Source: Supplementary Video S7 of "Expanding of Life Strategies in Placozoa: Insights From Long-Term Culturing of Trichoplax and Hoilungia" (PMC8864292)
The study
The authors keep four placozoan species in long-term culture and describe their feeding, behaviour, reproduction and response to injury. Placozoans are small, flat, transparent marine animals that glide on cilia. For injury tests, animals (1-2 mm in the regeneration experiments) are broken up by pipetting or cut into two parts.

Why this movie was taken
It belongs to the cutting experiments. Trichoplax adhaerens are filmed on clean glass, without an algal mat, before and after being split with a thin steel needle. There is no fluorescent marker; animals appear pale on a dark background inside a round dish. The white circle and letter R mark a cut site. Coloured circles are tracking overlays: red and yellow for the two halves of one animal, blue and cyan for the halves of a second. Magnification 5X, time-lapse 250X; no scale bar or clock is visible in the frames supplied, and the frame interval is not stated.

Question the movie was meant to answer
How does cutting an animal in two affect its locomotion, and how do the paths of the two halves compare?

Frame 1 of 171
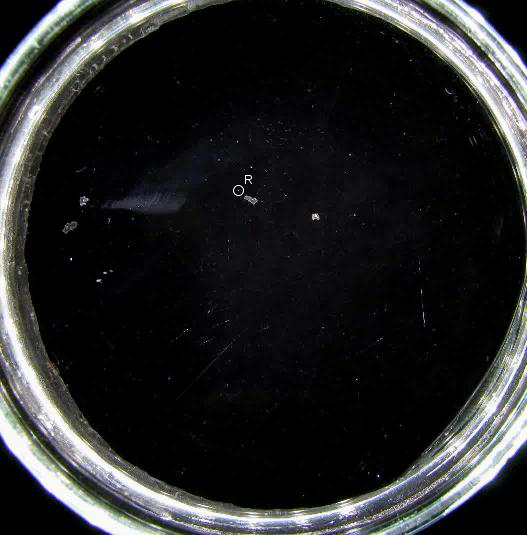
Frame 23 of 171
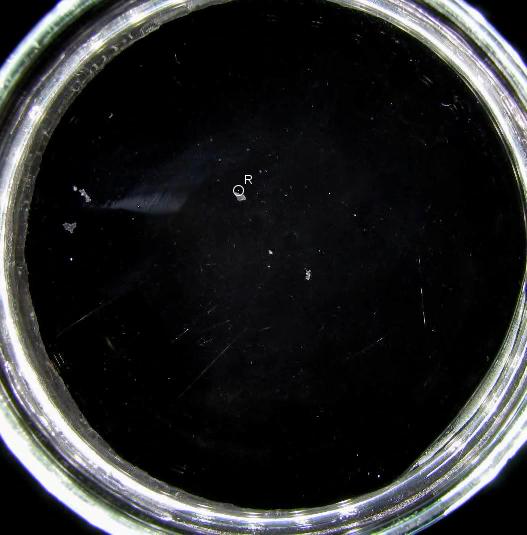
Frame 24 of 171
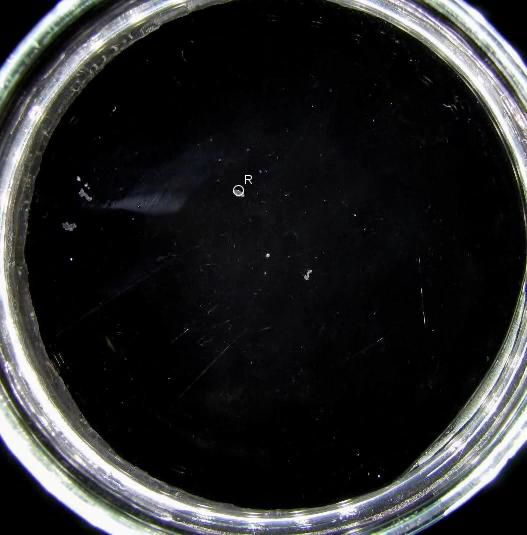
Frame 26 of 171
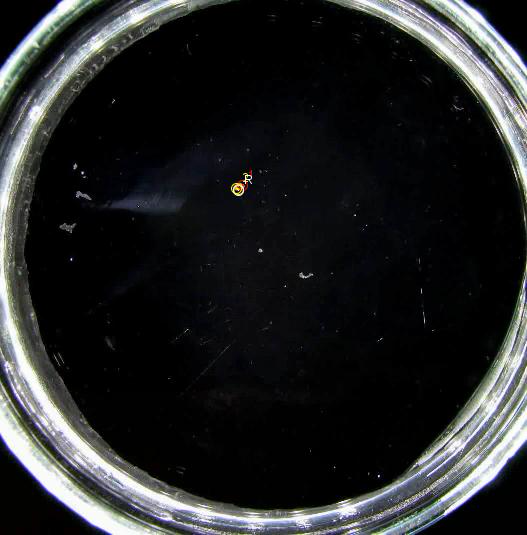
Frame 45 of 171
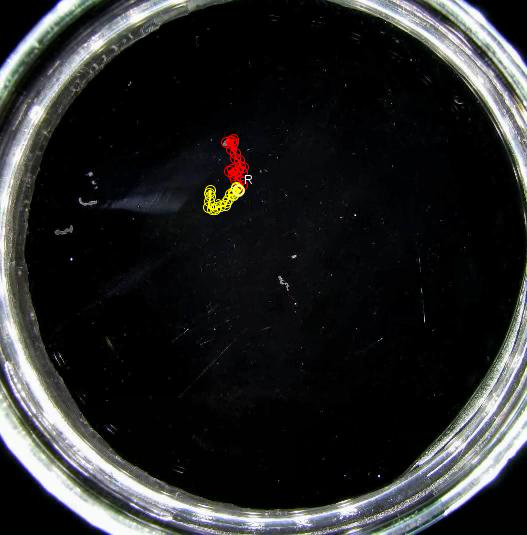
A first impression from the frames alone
Needle-cut halves cover more ground than their intact parents did. Seen in frames: the two animals later cut mostly turn and reshape before the needle. Afterwards all four halves lay down long, winding paths, covering by the earlier notes' estimate about five times the parents' distance per frame. The uncut wall animal shows no comparable rise. Inference: a smaller sole may align its cilia more easily, so less thrust is lost to opposed pulling; alternatives are wound-triggered searching, release of a peptide or other wound signal, or a weaker grip on the glass. Loss of propulsion with size would have been the simple expectation. Only two parents were cut, and different tracking methods before and after may bias the comparison.

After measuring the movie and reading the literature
Cut placozoan halves speed up; uncut neighbour does too
After two flat, gliding placozoans were cut, all four pieces moved about three to four times further per frame than the whole animals had, but the one uncut neighbour also sped up and then split by itself, so this movie cannot say how much of the rise is due to cutting.

What cannot be tested comes first. To blame the cut one needs whole animals as small as the halves, animals pricked but not divided, and raw video. None exists here. The nearest controls, an uncut neighbour and the two pieces into which it later split, came out partly against a cut-specific effect.

Trichoplax glides on beating cilia. The source paper says cut animals soon move without detectable change in locomotion pattern. The first reader saw the halves cover more ground while an uncut neighbour did not.

The first half of that holds. Over five-frame steps the two parents moved at about 0.8 px per frame and all four halves at 2.7-3.2, 3.5 to 4 times more. The ring tracker passed a synthetic test, and frames where the body itself is visible give similar speeds for three halves.

The second half is wrong. The uncut wall animal went from 0.14 to 1.1 and then 1.7 px per frame, after correcting a nudge of the dish. Both parents were speeding up before the needle. So before-and-after comparison mixes the cut with a shared rise. A similar rise is published: Trichoplax is slow on fresh glass and about three times faster on conditioned glass (PMC10133484), though over hours; the interval here is unknown.

The jump at the cut is modest and uneven. At the first cut speed rose 1.4- to 1.6-fold; at the second, one piece rose 2.7-fold and its sister 1.7-fold. At matched frames and five-frame steps the halves still beat whole uncut animals by 1.6- to 2.8-fold, but over ten frames red and blue no longer do in frames 47-62.

At frames 67-68 the wall animal split by itself with no needle in view. Its pieces moved at 1.9 and 2.2 px per frame against 2.1-3.5 for the halves; over ten frames the two groups nearly coincide, 1.5-1.6 against 1.6-2.1. That favours small size over wounding, in line with the better ordered movement of small Trichoplax (PMC10089153). It is one animal, and small pieces in the second dish moved at only 0.4-0.6, so smallness is not enough.

Seen: faster halves (4 of 4, two parents, one dish) and a faster uncut neighbour (1 of 1). Untested: cause, ciliary alignment, wound signal, grip and light. The rise is real; how much belongs to time, size or injury cannot be told. No other movie of the paper shows cutting.

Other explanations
1. Injury or wound signal is the main source of the extra (about 15%). For: halves beat whole uncut animals in frames 26-45 and 48-67 at lag 5. Against: first-cut step only x1.4-1.6; self-split pieces nearly match; parents rise before cutting. No sham prick. A diffusible signal from cut 1 could explain the neighbour's later rise, not the earlier rise of the parents.
2. Shared time trend alone, no effect of size or cut (about 15%). For: 3 of 3 animals accelerate; lag-10 values of halves and self-split pieces nearly coincide. Against: lag-5 excess over whole animals.
3. Tracking difference (about 5%). For: halves from hand-placed rings, parents from shapes. Against: visible-body-only speeds of 3.1-4.1 in three of four halves; few frames.
4. Needle or dish disturbance: the dish moved at frame 46; high speed persists over 40 frames. Not controlled.
5. Light response (animals here avoid light, Figure S1) or weaker grip: not tested.

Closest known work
Nearest: PMC10133484 (opened). Same: uncut Trichoplax speed up on clean glass, about threefold on conditioned glass. Differs: no cutting, slower time course. 
PMC10089153 (opened). Same: size matters; smaller animals more ordered. Differs: natural sizes, order rather than before/after-cut speed.
PMC10498350 (opened): no size dependence of thermotaxis direction; not cut speed. PMC8639732 (opened, keyword passages): wound healing; no cut-speed result in them.
PMC8864292 (source, opened): no detectable change after cutting.
Left as new: only the rough speed comparison of four halves with their two parents and one neighbour.

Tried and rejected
My earlier statement that pieces rise 'immediately two to three times' is withdrawn: at the first cut the step is x1.4-1.6. Half areas: too obscured to measure. One-frame path as sole measure: jitter. First segmentation gave no output, repeated. White R circle masked in parent 1. Small bright fast dots and the twisting mid-dish body as size controls: rejected, may be floating. Second dish: weak counterexample only, history unknown. No conversion to real speed: no scale or frame interval.

